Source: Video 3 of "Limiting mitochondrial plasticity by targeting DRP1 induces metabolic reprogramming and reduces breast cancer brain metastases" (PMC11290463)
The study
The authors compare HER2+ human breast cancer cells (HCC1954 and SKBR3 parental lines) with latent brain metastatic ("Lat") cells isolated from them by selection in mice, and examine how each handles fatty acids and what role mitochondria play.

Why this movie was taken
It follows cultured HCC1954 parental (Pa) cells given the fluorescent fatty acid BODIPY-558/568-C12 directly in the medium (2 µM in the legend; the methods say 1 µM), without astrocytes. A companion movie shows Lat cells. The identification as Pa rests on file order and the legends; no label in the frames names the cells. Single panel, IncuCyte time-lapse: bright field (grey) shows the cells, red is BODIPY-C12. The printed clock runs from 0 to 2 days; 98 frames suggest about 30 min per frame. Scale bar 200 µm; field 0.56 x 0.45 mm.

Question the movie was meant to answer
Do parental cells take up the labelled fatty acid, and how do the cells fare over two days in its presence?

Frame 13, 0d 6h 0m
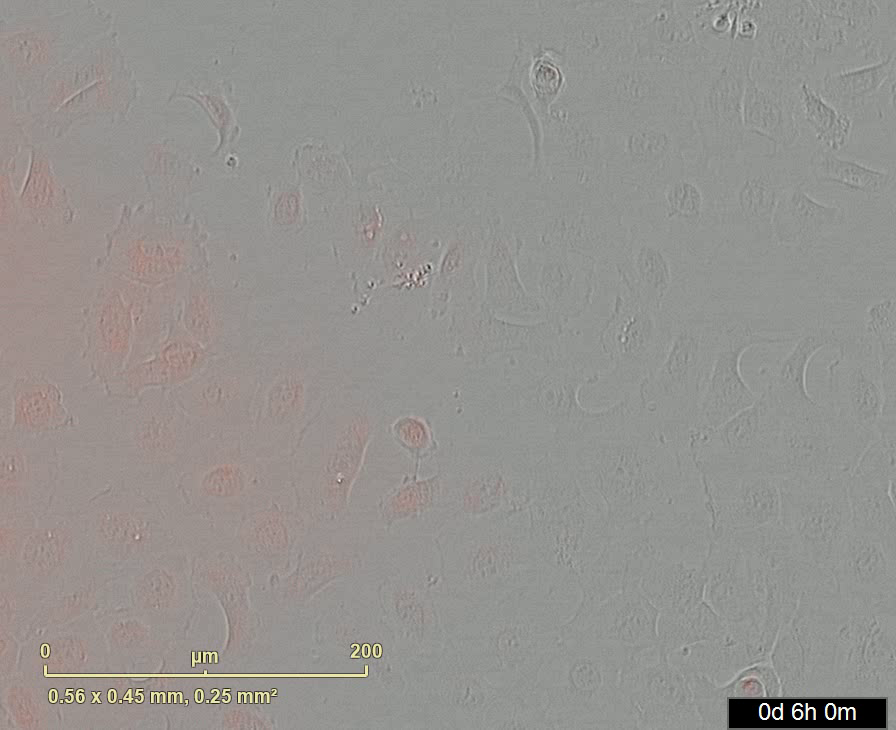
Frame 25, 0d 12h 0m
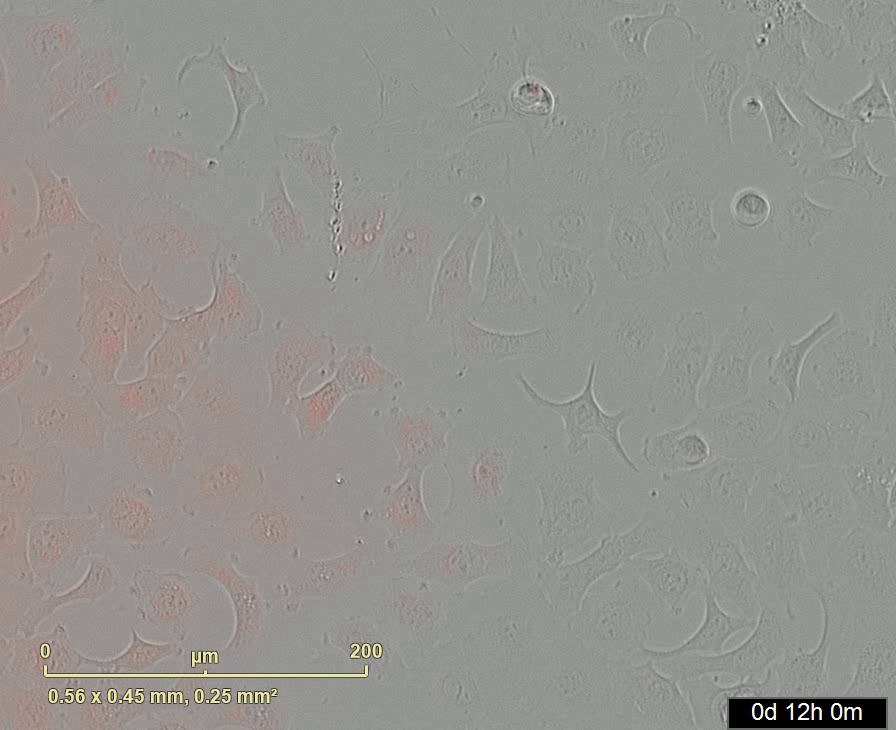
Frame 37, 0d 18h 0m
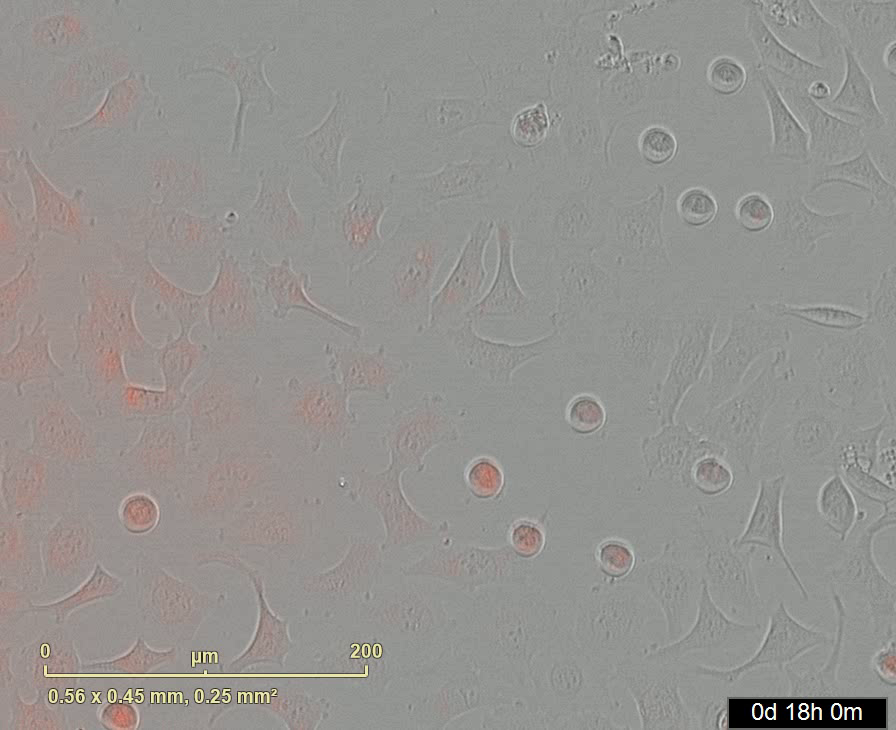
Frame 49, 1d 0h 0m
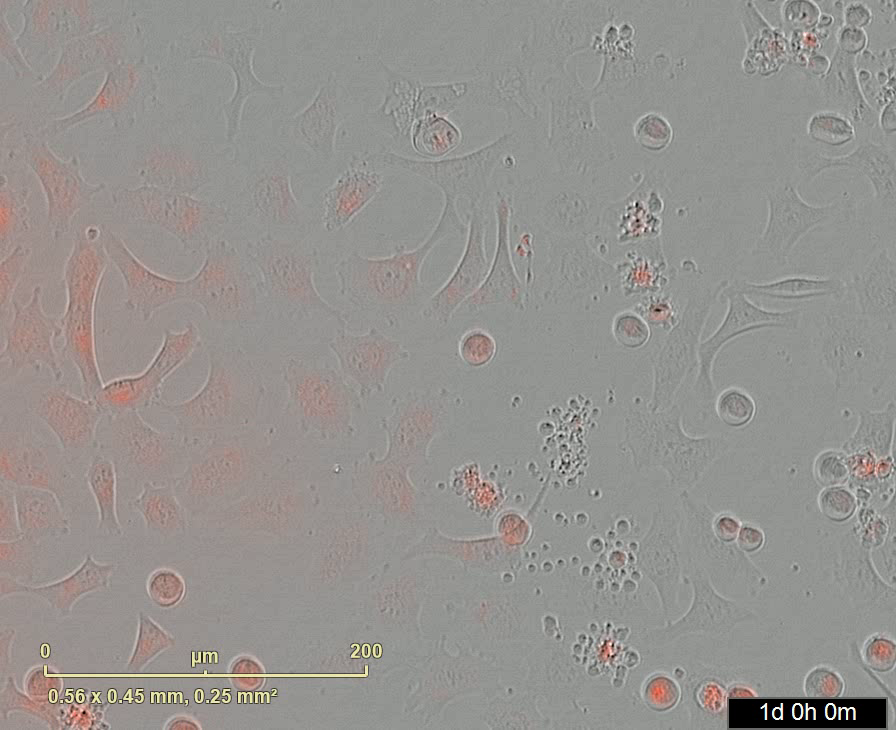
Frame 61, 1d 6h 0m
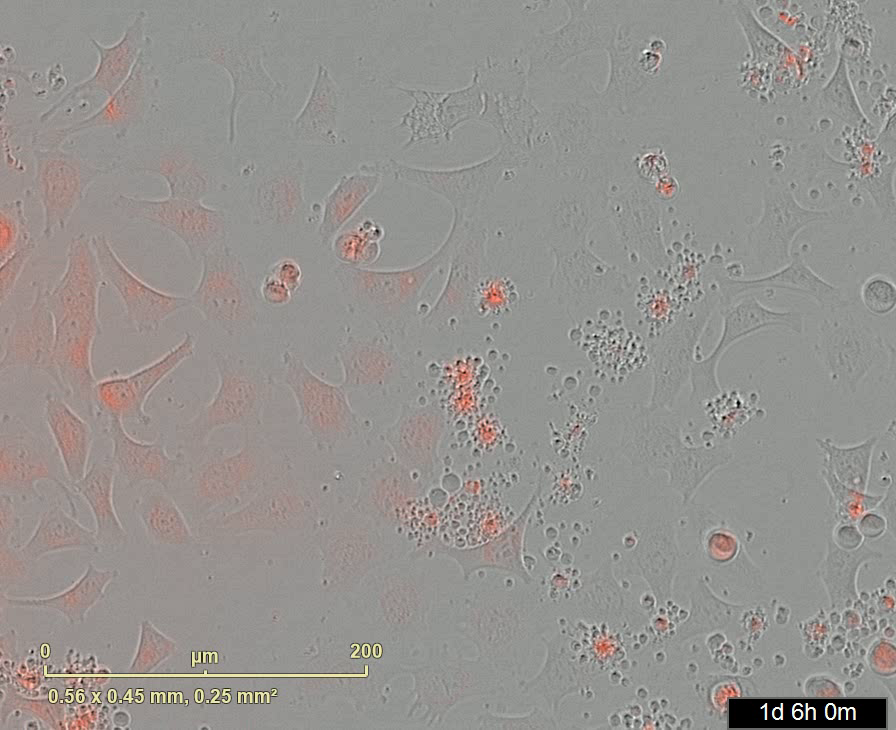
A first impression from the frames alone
Cells born early in the movie round again 30-37 h later, so much late rounding may be their next timed mitosis. Seen: the static speck on the plate lets these four cells be followed between sampled frames. The upper 5 h sister is flat until about 34 h and a sphere by 35 h (about 30 h after birth). The lower 5 h sister rounds by about 40.5 h (about 35.5 h) and is two cells by 43 h. The brighter 8.5 h sister rounds by 46 h (about 37 h). Inference: similar birth-to-rounding intervals suggest cells keep cycling under the fatty acid and that late 'bursts' are partly scheduled mitotic entries that then fail, not random stress retraction. The notes treat these spheres as unrelated events of unknown cause. Only three intervals are available, and they are limited to survivors and to the movie length.

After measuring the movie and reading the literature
Many late rounded cells are failing divisions
Three of four cancer cells born early in one movie rounded up 30-37 hours later and died; across the field 12 of 24 rounded cells visibly divided and 19 of 24 burst, so many late deaths look like failed divisions, but neither a fixed timer nor the fatty acid as the cause is shown.

What could not be shown comes first. The test of age against clock time was not significant, the companion movie did not repeat the timing, and there is no DNA marker, dye-free or dark control. Cause is untested.

The first reader said that cells born early in the movie round up again 30-37 h later. As an observation this holds for 3 of the 4 cells. After registering the stage jitter, all four can be followed in every frame. The upper cell of the 5 h pair rounds at 35.0 h and bursts around 38 h without dividing. Its sister rounds at 40.5 h, cleaves at 43 h, and both daughters burst at 44 h. The brighter cell of the second pair rounds at 45.5 h and bursts at about 47 h. The fourth is still flat at the end.

That late rounding is often mitosis is supported in this field. Of 24 roundings catalogued by eye (one duplicate removed), 12 cleave and 19 burst; one long-lived sphere shows a plate-like bar before splitting across it. The other 12 were not seen to cleave, two of the three tracked cells among them, and a sphere present at the start flattened without visible cleavage.

The timing claim is weak. Another sister pair, present at time zero, stays flat for 48 h. The early-born sample is 30, 35.5, about 37, >39.5, >48 and >48 h, so the quoted range reflects the movie's length. No identified newborn in the main movie rounded before 30 h, but p is 0.16-0.57. In the companion Lat movie, three newborn pairs did not round again within about 28-35 h, and one cell near another pair may have rounded within about 2 h.

More striking is how long cells stay round. Two early mitoses take about half an hour at this sampling, though a third takes 1.5 h and fails. The 12 catalogued roundings at 9.5-19.5 h last a median of about 6 h, up to 11.5 h, and most of those cells die. Some of what the paper scores as death may therefore be death in or after a stalled mitosis.

The paper, where read, reports only uptake and live/dead fractions. Mitotic death linked to lipid droplets is known in liver cancer cells (PMC9561781), and light alone can slow mitosis (PMC10620154, PMC12738901). I rate this a new case of a known kind.

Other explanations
1. Stress rounding unrelated to mitosis (about 20% as the main cause). For: 12 of 24 spheres, and 2 of 3 tracked cells, not seen to cleave; one early sphere re-spread without cleavage. Against: the other 12 cleave; spheres stay smooth for hours while neighbours stay flat.
2. Rounding set by exposure time rather than age (about 45% for the timing). For: few roundings before 11 h, many at 12-23 h, more after 34 h; medium replaced when dye was added; age test not significant. Against: no identified newborn in the main movie rounds before 30 h. Too few cells to separate the two.
3. Phototoxicity of a bright lipid dye imaged about every 30 min (cause of the stalling, about 35%). For: light lengthens mitosis. Against: published delays are minutes to an hour or so, here hours. Untestable: no dark or dye-free movie.
4. Fatty-acid or lipid-droplet interference with the spindle (about 35%). For: long stalls follow hours of dye loading; lipid droplets can disturb spindles. Against: dim right-side cells stall as well, though uneven red background prevents a dose comparison; one abnormal division is seen by 8.5-10 h. Untestable here.
5. Tracking or frame artefact (<3%): registration and the speck argue against it; only frame 98 duplicates 97.

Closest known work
Nearest: PMC9561781 (opened): Trip13 loss in liver cancer cells makes lipid droplets accumulate and act as extra microtubule organisers, giving mitotic arrest and mitotic death. Same: lipid-linked mitotic death. Differs: gene knockdown and de novo lipogenesis, not added BODIPY-C12; other cells. Left as new: only the case, stalled and lethal roundings in a HER2+ breast line under BODIPY-C12 in one field.
PMC10620154 (opened): strong light prolongs mitosis; minutes, blue light, no death.
PMC12738901 (opened): light-dose-dependent delay and arrest of rounded cells in brightfield; no lipid dye.
PMC6120658, PMC5278668 (abstracts only): death after extended mitosis; different trigger.
PMC8396597 (abstract only): palmitate kills microglia without changing the cell-cycle profile, which points the other way.
No paper found measuring mitosis under BODIPY-C12 and no HCC1954 cycle length found, so 30-37 h could not be compared with a published value.

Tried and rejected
Automatic sphere detection: first version returned nothing; the faster one ran but debris and the printed clock swamped it, so the catalogue is by eye by one reader. Fisher test of age against rounding: not significant, and its total of older cells was assumed, not counted. One catalogue entry proved to be the same cell cleaving with blebs and re-fusing (frames 43-67) and was removed by hand; a check prints the uncorrected tally (25 entries, 13 split, 20 burst). Zoom for condensed chromatin in the three tracked cells: no clear plate, although the same zoom shows one in a left-field cell. Companion newborn tracking: limited by crowding. A last picture check of the companion pair returned no picture.

